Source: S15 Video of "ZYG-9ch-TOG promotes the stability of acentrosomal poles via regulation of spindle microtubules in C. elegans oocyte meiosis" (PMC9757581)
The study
The authors use rapid protein depletion, fixed and live imaging, and fluorescence recovery after photobleaching (FRAP) to study how oocyte meiotic spindles, which lack centrosomes, keep their poles, and how pole proteins behave there compared with at mitotic centrosomes.

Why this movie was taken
It is a FRAP recording of the pole protein ASPM-1, which binds microtubule minus ends. It shows one Metaphase II oocyte spindle in a live, intact worm mounted on an agarose pad; no depletion is described. Green is GFP::ASPM-1; magenta is mCherry::histone (chromosomes). The pole on the left is photobleached with a 405 nm laser (5 repetitions of 100 ms). The polar body is not visible in the selected z-stacks. Single merged panel, 39 frames; the printed clock runs from -10 s to 180 s, about 5 s per frame if evenly spaced. Time 0 is presumably the bleach, but this is not stated. Scale bar 2.5 µm.

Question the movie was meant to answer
How does the GFP::ASPM-1 signal at the bleached pole and at the unbleached pole behave over time?

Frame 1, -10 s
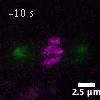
The oocyte is holding a bipolar Metaphase II spindle with no centrosomes to organise its ends. In such spindles, motors and crosslinkers sort microtubules and gather their minus ends into poles; ASPM-1 binds those minus ends, and in other work on worm oocytes it helps focus them, together with dynein. Here GFP::ASPM-1 forms two diffuse caps roughly 9 µm apart, and the mCherry::histone-marked chromosomes sit as separate masses midway between them. That arrangement fits sister chromatids aligned and awaiting anaphase, with no sign of segregation. The microtubules are unlabelled, so the fibres linking poles to chromosomes are inferred.

The pole about to be bleached carries the more compact, stronger ASPM-1 signal, while the other is fainter and more spread. This may reflect spindle tilt or focus as much as a real difference in protein, so each pole is best compared with its own starting level.

Bleaching should destroy fluorescence without removing the protein. Return of signal would then mean that bleached ASPM-1 is being replaced by unbleached molecules, from the cytoplasm or carried along spindle microtubules; persistent darkness would mean that it is stably held. The unbleached pole reports imaging-related fading, focus drift and any exchange between poles. This frame is the pre-bleach baseline.

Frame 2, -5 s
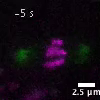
The spindle is still holding a steady bipolar metaphase, and GFP::ASPM-1 remains concentrated at both poles, so no bleaching is evident yet. Both poles and the chromosomes have shifted together by roughly half a micrometre, and the pole-to-pole distance is unchanged within what these diffuse caps allow. The hazy signal outside the spindle moves in a similar direction, so the cause is probably movement of the worm or oocyte rather than force within the spindle.

The mCherry::histone masses now show a clearer gap between the middle and lower chromosomes. Each mass is stretched along the pole-to-pole axis, and the gap runs along that axis too, so it separates neighbouring chromosomes and not sister chromatids being pulled to opposite poles. A slight change in focus or tilt could reveal it.

With two similar pre-bleach frames, small differences in cap shape or brightness reflect motion and noise; a bleach effect should exceed them.

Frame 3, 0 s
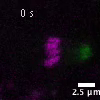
The laser has probably just destroyed the GFP fluorescence at the targeted pole, where ASPM-1 has fallen from the stronger of the two caps to background, far beyond the pre-bleach variation. The faint ASPM-1 signal extending from that pole toward the chromosomes is gone too, so the bleach probably reached much of that half-spindle. The protein itself should still be bound to minus ends: the chromosomes remain in a compact group between the pole positions, with no sign of collapse, although the dark pole's structure cannot be seen directly. No replacement by fluorescent ASPM-1 is detectable yet, making this the starting point for recovery.

The unbleached pole looks brighter and more compact, while the chromosomes look shorter along the spindle axis and less separated. Changes in both labels within about 5 s suggest a shift in focus or tilt, rather than ASPM-1 transferring between poles or chromosomes compacting.

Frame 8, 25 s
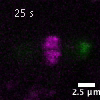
The bleached pole is beginning to regain fluorescent ASPM-1, which suggests that some of its bleached molecules are already being exchanged for unbleached ones. A faint haze is measurable within 5 to 10 s and grows steadily to 25 s. It is as strong between the pole and the chromosomes as at the pole itself: that inner half-spindle has regained roughly half of its lost signal, the pole region only about a quarter, and no cap has reformed. This fits ASPM-1 first binding minus ends scattered through the half-spindle. In other work, metaphase minus ends lie throughout worm oocyte spindles, and bleached tubulin marks near meiosis I poles move poleward at about 8.5 µm/min (PMC8225387). Delivery to the pole by such flow is therefore possible, but no clear poleward movement of ASPM-1 is visible yet.

The unbleached pole keeps a strong ASPM-1 cap that varies in shape and brightness from frame to frame. It dips at 5 to 15 s but returns, with no lasting matching loss, so cytoplasmic ASPM-1 is a plausible source, although a small contribution from that pole cannot be excluded.

The chromosomes shift relative to one another, probably through slight tilt or focus changes, but stay in one central group. The spindle is therefore still in metaphase while its pole protein turns over.

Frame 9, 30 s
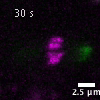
The bleached half-spindle gains very little fluorescent ASPM-1 over these 5 s, no more than frame-to-frame scatter. The signal remains a faint, broad haze, about as strong between pole and chromosomes as at the pole, while the unbleached pole keeps a strong cap. This small step fits the gradual rise since the bleach and need not be a pause. In other work, tubulin at worm oocyte poles recovers with half-times of roughly 4 to 11 s (PMC8225387, PMC11398696), so the slow return here probably reflects how ASPM-1 is supplied or held and not just microtubule turnover.

The mCherry::histone masses now look sharper, and the upper mass resolves into two bars, with the wider gap below them still running along the spindle axis. These are probably neighbouring chromosomes brought into better focus, not sister chromatids separating, because no mass has split toward opposite poles. The chromosomes sit about half a micrometre nearer the unbleached side and the ASPM-1 cap has shifted sideways by a similar amount. Haze outside the spindle moves too, so worm or oocyte motion with slight tilt explains this more simply than a force imbalance caused by bleaching. The spindle still appears to be in metaphase.

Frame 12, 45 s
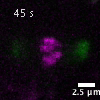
The bleached pole is concentrating its returning ASPM-1: fluorescent molecules now form a recognisable cap at the pole position instead of a broad, barely detectable haze. Between 30 and 45 s the pole region roughly doubles in signal while the inner half-spindle stays flat, and the centre of the returning ASPM-1 moves about 0.3 µm poleward. This is what poleward delivery of ASPM-1 on minus ends would produce, though direct binding at the pole, or the pole tilting into view, could look similar. Most of the gain appears in the last 5 s, so better focus probably exaggerates it. The cap is still much weaker than the one at the unbleached pole, which shows no matching loss and is itself slightly stronger than at 30 s.

ASPM-1 returning to a discrete cap suggests that the minus ends stayed gathered there while dark.

The mCherry::histone group has widened along the spindle axis from about 2.4 to nearly 3 µm, mostly by 40 s, with its masses more staggered. Tilt or small chromosome movements could explain this; very early anaphase cannot be excluded, but no gap yet divides sister sets facing opposite poles.

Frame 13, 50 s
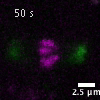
The bleached pole is still replacing its dark ASPM-1 with fluorescent molecules: its cap is now stronger and rounder than at 45 s, though still clearly weaker than the unbleached cap. A second consecutive gain makes it less likely that the first was only a focus effect, and the histone signal has not brightened alongside it. Tilt could still exaggerate a single step. The new signal is concentrated at the pole rather than in the half-spindle, so binding sites there probably remain clustered, but direct binding and rapid poleward delivery are not distinguished.

The unbleached pole shows no clear loss. Its ASPM-1 has a tighter core and a faint tail toward the chromosomes, which fits minus ends distributed within the half-spindle.

Both poles and chromosomes have shifted together by about 0.3–0.5 µm, with pole separation still close to 10 µm. The chromosome group has not widened further, giving no support for anaphase onset.

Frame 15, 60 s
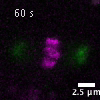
The bleached pole is still exchanging ASPM-1, but its signal does not rise steadily. At 55 s the cap became bright and tight enough to match its own pre-bleach level, then by 60 s it weakened and spread to about its 50 s level or slightly below, its core losing more than half its brightness in 5 s. Bound ASPM-1 is unlikely to leave that quickly after slow recovery. The unbleached cap dims only about 10%, so the spindle probably tilted and took mainly the bleached pole out of focus. The 55 s peak may likewise overstate recovery, so the trend over many frames is the better guide. ASPM-1 remains clearly above its post-bleach low.

The bleached cap moves about 0.8 µm and the chromosomes about half a micrometre toward the unbleached pole, which barely moves, so the apparent pole separation drops from nearly 10 to just over 9 µm. Worm oocyte spindles do shorten before anaphase, but this single 5 s step, with such diffuse caps, fits tilt better.

The mCherry::histone masses now look shorter along the spindle axis. This weakens the early-anaphase possibility raised at 45 s; the chromosomes still form one central group.

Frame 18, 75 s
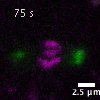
The bleached pole has kept the ASPM-1 it regained: its signal stays faint until 65 s, then becomes brighter and tighter by 75 s. The unbleached cap does more than recover from its 60 s dimming: by 70–75 s it is clearly stronger than at any earlier time, about three times its pre-bleach level, with no matching change in total histone signal. That pole may have tilted further into view or be gaining ASPM-1. It is therefore a shifting reference, and part of the bleached pole's present gain need not be exchange. The bleached pole is still clearly weaker than both its partner and its own pre-bleach state, so its replacement looks incomplete.

The mCherry::histone masses rearrange mostly after 70 s. The lowest one becomes a shallow V more than 3 µm long, probably because neighbouring chromosomes now overlap in view, and the whole group widens along the spindle axis. Pole separation falls from about 9.5 to 8.7 µm in the same 5 s. Shortening with chromosome spreading could mark an approach to anaphase, but tilt could also explain it, and no gap divides sister sets. Persistence in later frames would help distinguish these.

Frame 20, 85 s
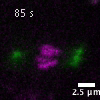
The bleached pole keeps its recovered ASPM-1 and gathers it into a rounder cap that is about a third brighter than at 75 s, which fits continuing replacement at clustered minus ends. Its overall signal is now close to its own pre-bleach level. Meanwhile the unbleached cap dims by under a fifth and stretches into an oblique band about 3 µm long, though it remains far stronger than before the bleach. Opposite changes at the two poles could reflect ASPM-1 shared through the cytoplasm, but the altered shape points more to the spindle rotating or tilting, so the narrowing difference between poles should not all be read as exchange.

Pole separation stays near 8.8 µm and the chromosome group stays more than 3 µm wide along the spindle axis, so the change at 75 s was not a one-frame fluctuation. That makes real shortening more plausible, although a sustained tilt would look the same. The upper chromosomes now overlap, while the lower V becomes two roughly parallel bars, probably neighbouring chromosomes seen from a new angle. No gap separates sister sets facing opposite poles, so anaphase is still not evident.

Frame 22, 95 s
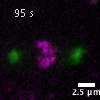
The bleached pole holds more fluorescent ASPM-1 than at any earlier point in its recovery. Its cap fills out by 90 s and is fuller and brighter by 95 s, approaching the unbleached pole and about a third above its own pre-bleach level. Continued replacement at clustered minus ends fits this, but the unbleached cap also contracts from an oblique band into a shorter, brighter focus, so better focus or alignment probably adds to the gain. The unbleached pole, never bleached, is now well over twice its starting brightness, so both poles have risen together. Judged against its partner, the bleached pole has regained only a little over half of its original lead, so passing its own starting level does not prove full replacement.

The unbleached pole shows no lasting loss: its dimming at 85 s has reversed, which argues against that dip being ASPM-1 given up to its partner.

Pole separation returns from about 8.8 to 9.2 µm, and the chromosome group narrows to under 3 µm. This weakens the shortening suggested at 75–85 s and favours tilt. The chromosomes shift into a staggered arrangement with a notch facing the bleached pole, but no sister sets separate, so metaphase continues.

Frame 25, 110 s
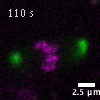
The whole spindle is turning, while the bleached pole holds its recovered ASPM-1. Its signal rose once more by 100 s, dimmed and shrank at 105 s, and returned at 110 s to a small, round focus no stronger than at 100 s. The unbleached cap becomes distinctly brighter and more compact, mostly in the last 5 s. The near-equality at 95 s was therefore partly a dim view of the unbleached pole. Exchange may be levelling off, but focus changes prevent calling a plateau.

After 100 s the pole-to-pole axis swings by roughly 8–9°, chiefly as the unbleached pole moves sideways. The upper chromosomes shift toward the bleached side relative to the lower ones, as expected if poles and chromosomes turn together as a connected structure. In other worm oocyte work, spindles shorten and then rotate through dynein as anaphase approaches (PMC8963883). Here pole separation instead rises from about 9.2 to 9.9 µm, near its 50 s value, so passive turning or changing tilt is more likely. The chromosomes remain one staggered group, still in metaphase.

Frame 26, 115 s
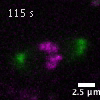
The bleached pole keeps its regained ASPM-1 but shows no further gain: its cap is smaller and somewhat dimmer overall, though the core stays nearly as bright as at 110 s. The unbleached cap loses more brightness and becomes patchier, so the poles again look nearly equal, as at 95 s. Both poles dim in the same step, so tilt or focus explains the change better than transfer between them.

Pole separation falls from about 9.9 to 9.0 µm, mostly because the bleached pole moves about 0.7 µm and the chromosomes about 0.4 µm toward the unbleached side, much as at 60 s. Worm oocyte spindles shorten before anaphase in other work (PMC8963883), but nearly 1 µm in 5 s is probably tilt or tissue motion. The axis keeps its new angle, so the turn at 110 s has persisted.

The upper chromosomes overlap into one mass, separated from the lower ones by a narrow gap running roughly pole to pole. This fits neighbouring chromosomes in metaphase, not anaphase.

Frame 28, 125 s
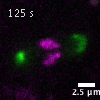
The bleached pole now holds a compact, bright ASPM-1 focus, its strongest since the bleach, and for the first time it outshines its partner, as it did before bleaching. Nearly all the gain comes after 120 s, too abrupt for the slow exchange seen so far, so better focus or tilt probably contributes. Focus can only reveal fluorescent molecules already present, however, so substantial replacement has occurred, and the apparent levelling off at 110–115 s probably understated it.

The unbleached pole's ASPM-1 bends into a crescent open toward the chromosomes, beginning at 120 s and clearer by 125 s. Its minus ends may line a broad, cup-like pole, as could occur without a centrosome to concentrate them at one point. Its dimmer, spread-out signal need not mean protein loss.

Pole separation stays near 9 µm. The gap between upper and lower chromosomes widens but still runs roughly pole to pole, so it separates neighbouring chromosomes in metaphase, not sister sets.

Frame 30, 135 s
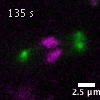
The bleached pole keeps most of its regained ASPM-1, but its core dims from the 125 s peak, mostly by 130 s. That peak was therefore helped by focus, as suspected, and the two poles now have cores of similar brightness. A faint ASPM-1 tail again runs from the bleached pole toward the upper chromosomes, like the one lost at bleaching, so minus ends along that half-spindle have probably exchanged protein too.

The unbleached pole's crescent fills in by 130 s and becomes an elongated cap with one brighter focus by 135 s. This weakens the cup-shaped pole proposed at 125 s, since a changing view of patchy minus-end clusters could produce both shapes.

Pole separation falls from about 9 to 8.4 µm, the shortest so far, mostly by 130 s and with both poles shifting inward. Gradual shortening may underlie this, but the abrupt step and chromosome masses changing outline favour tilt. The gap between the masses still separates neighbours, not sister sets.

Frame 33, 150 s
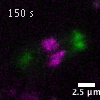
The bleached pole loses apparent ASPM-1 steadily across this interval: its compact focus dims frame by frame and by 150 s is a broad, faint cap well below its partner. Real release of ASPM-1 or loosening of the minus-end cluster cannot be excluded. The pole probably tilted out of focus, however, because its signal blurs as it fades. General fading from imaging is unlikely, since the unbleached cap stays strong and fills out at 145 s before showing two foci at 150 s. This dip therefore does not cancel the earlier recovery.

The spindle also turns by about 5° after 140 s, with the lower chromosomes shifting toward the unbleached side relative to the upper ones. As at 110 s, this fits poles and chromosomes turning together. Pole separation stays near 8.2–8.4 µm, so the shorter length has lasted 15–20 s; slow shortening and sustained tilt both remain possible. The chromosomes still show no division into opposing sister sets.

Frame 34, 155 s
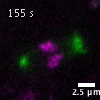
The bleached pole still holds the fluorescent ASPM-1 it had regained, because its cap returns within 5 s from a broad, faint patch to a compact focus with a core brighter than its partner's. Exchange has taken tens of seconds in this movie, so such a jump is far more likely to be the pole coming back into focus than a burst of new binding. This weakens the alternatives of ASPM-1 release or a loosened minus-end cluster raised at 150 s. The tight focus again suggests that ASPM-1 returns to minus ends that remain gathered.

The unbleached pole keeps a large cap, but its two foci merge into a more even, slightly dimmer band, without a clear matching loss.

Both poles and the chromosomes shift the same way by roughly 0.3–0.5 µm, while pole separation stays near 8.3 µm, so the shorter length persists without further shortening. The upper chromosome mass flattens and its gap from the lower mass widens, probably through tilt. The gap still runs roughly pole to pole, so there is no evidence of anaphase.

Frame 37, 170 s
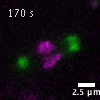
The bleached pole keeps its regained ASPM-1, now spread through a broader, rounder cap instead of the tight focus seen until 165 s. Its core is dimmer, but the larger area means this need not be loss; slight defocus or minus ends spreading apart could both produce it. No further exchange is evident.

The unbleached pole also retains a strong signal. Its band becomes hooked, with one arm reaching toward the chromosomes and a brighter focus at the other end. A similar curve at 125 s soon disappeared, so changing views of a broad, patchy pole remain the likelier explanation.

Pole separation falls to about 7.9 µm, the shortest yet, mostly after 165 s as the unbleached pole shifts inward. That step is probably partly tilt, but the overall decline from about 9 µm at 115–125 s makes real shortening, known before anaphase in worm oocytes, more plausible. The upper chromosomes thicken into a rounder mass and the lower mass stretches obliquely, yet no sister sets separate toward opposite poles.

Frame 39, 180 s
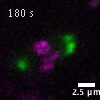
The bleached pole ends the recording still holding much of the ASPM-1 it regained, so its protein turns over substantially within about two minutes while the pole itself stays gathered. Its cap tightens and brightens at 175 s, then dims by 180 s, still somewhat above its pre-bleach level. The unbleached pole brightens mostly by 175 s, then tightens into a strong focus with a fainter patch beside it, and ends about three to four times brighter than before the bleach. Both poles rise together before one falls, which fits tilt across patchy minus-end clusters better than transfer, so the final inequality is a poor measure of how complete recovery is. The lasting gain at the unbleached pole makes cytoplasmic ASPM-1 the likelier source, though sharing between poles is not excluded.

Pole separation is about 8 µm at 175 s and 7.5 µm at 180 s, as the unbleached pole shifts inward. The longer decline since 125 s still suggests shortening, but this step is probably partly tilt. The upper chromosome mass resolves into two bars lying roughly pole to pole, and the lower one looks more divided, probably neighbouring chromosomes. Anaphase is not evident by the end.

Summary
The oocyte keeps a Metaphase II spindle bipolar without centrosomes, probably by gathering microtubule minus ends into poles where ASPM-1 binds. Before the bleach (-10 and -5 s), GFP::ASPM-1 capped both poles, about 9 µm apart, with chromosomes between them. At 0 s the targeted pole fell to background. Fluorescent ASPM-1 returned within 5–10 s as a faint haze, at first as strong between pole and chromosomes as at the pole. It then concentrated poleward into a recognisable cap by 45 s, approached the other pole's brightness by 95 s and formed a compact, bright focus at 125 s. Later dips, as at 150 s, reversed within seconds and so probably reflect tilt or focus.

The returning ASPM-1 settled into a discrete cap, so the minus ends probably stayed gathered while their bound protein was replaced. The early order, half-spindle then pole, fits poleward delivery, as microtubules in these spindles flow poleward in other work (PMC8225387), but direct binding at the pole is not excluded. The unbleached pole kept a strong signal throughout and brightened. Meanwhile the spindle axis turned about 20° and pole separation fell to about 7.5 µm by 180 s. The chromosomes rearranged but showed no clear anaphase separation.

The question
The movie answers the question partly: the direction is clear, the kinetics are not. The bleached pole lost its ASPM-1 signal at 0 s, regained its own pre-bleach level by about 85–95 s, and ended moderately above it. ASPM-1 there is therefore dynamic. The unbleached pole showed no sustained loss; it varied in shape and ended three to four times brighter than at -10 s. That makes cytoplasmic supply likelier than transfer between poles, without excluding transfer. The extent of recovery depends on the reference: complete against the pole's own start, but only about 40–70% (95, 125 and 155–180 s) if the partner's rise is treated as a change in view. Motion, tilt and focus also prevent a reliable half-time or plateau. In the companion mitotic recording, centrosomal ASPM-1 also returns, to roughly two-thirds of its start by 100 s, but one spindle of each kind cannot support a comparison of rates.

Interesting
1. Both poles are brighter late (135 and 180 s) than before bleaching, most strikingly the one that was never bleached. ASPM-1 may be accumulating, so recovery could combine net recruitment with exchange. Total histone signal and background noise stay nearly constant, which argues against display scaling, and the unbleached poles in the companion ZYG-9 oocyte and ASPM-1 mitotic recordings do not brighten this way. Confidence is low, because this pole could have tilted into the imaged planes. Unbleached spindles could be measured in full z-stacks at constant settings.

2. The spindle shortened and turned together, mostly after 100 s. In other work, worm oocyte spindles shorten and rotate before anaphase, with rotation depending on dynein (PMC8963883), so this spindle may be nearing that transition. Confidence is moderate for the in-plane turn and low to moderate for true shortening. Three-dimensional tracking through anaphase, with and without dynein depletion, would test it.

3. The unbleached pole often looks broad and patchy (85, 135 and 180 s), while its partner is compact; before the bleach the two caps were similar in area. The poles may gather minus ends differently, perhaps because one is nearer the cortex. Confidence is low, since tilt could cause this and bleaching itself could contribute. Labelled microtubules and a membrane marker, in bleached and unbleached spindles, would help.

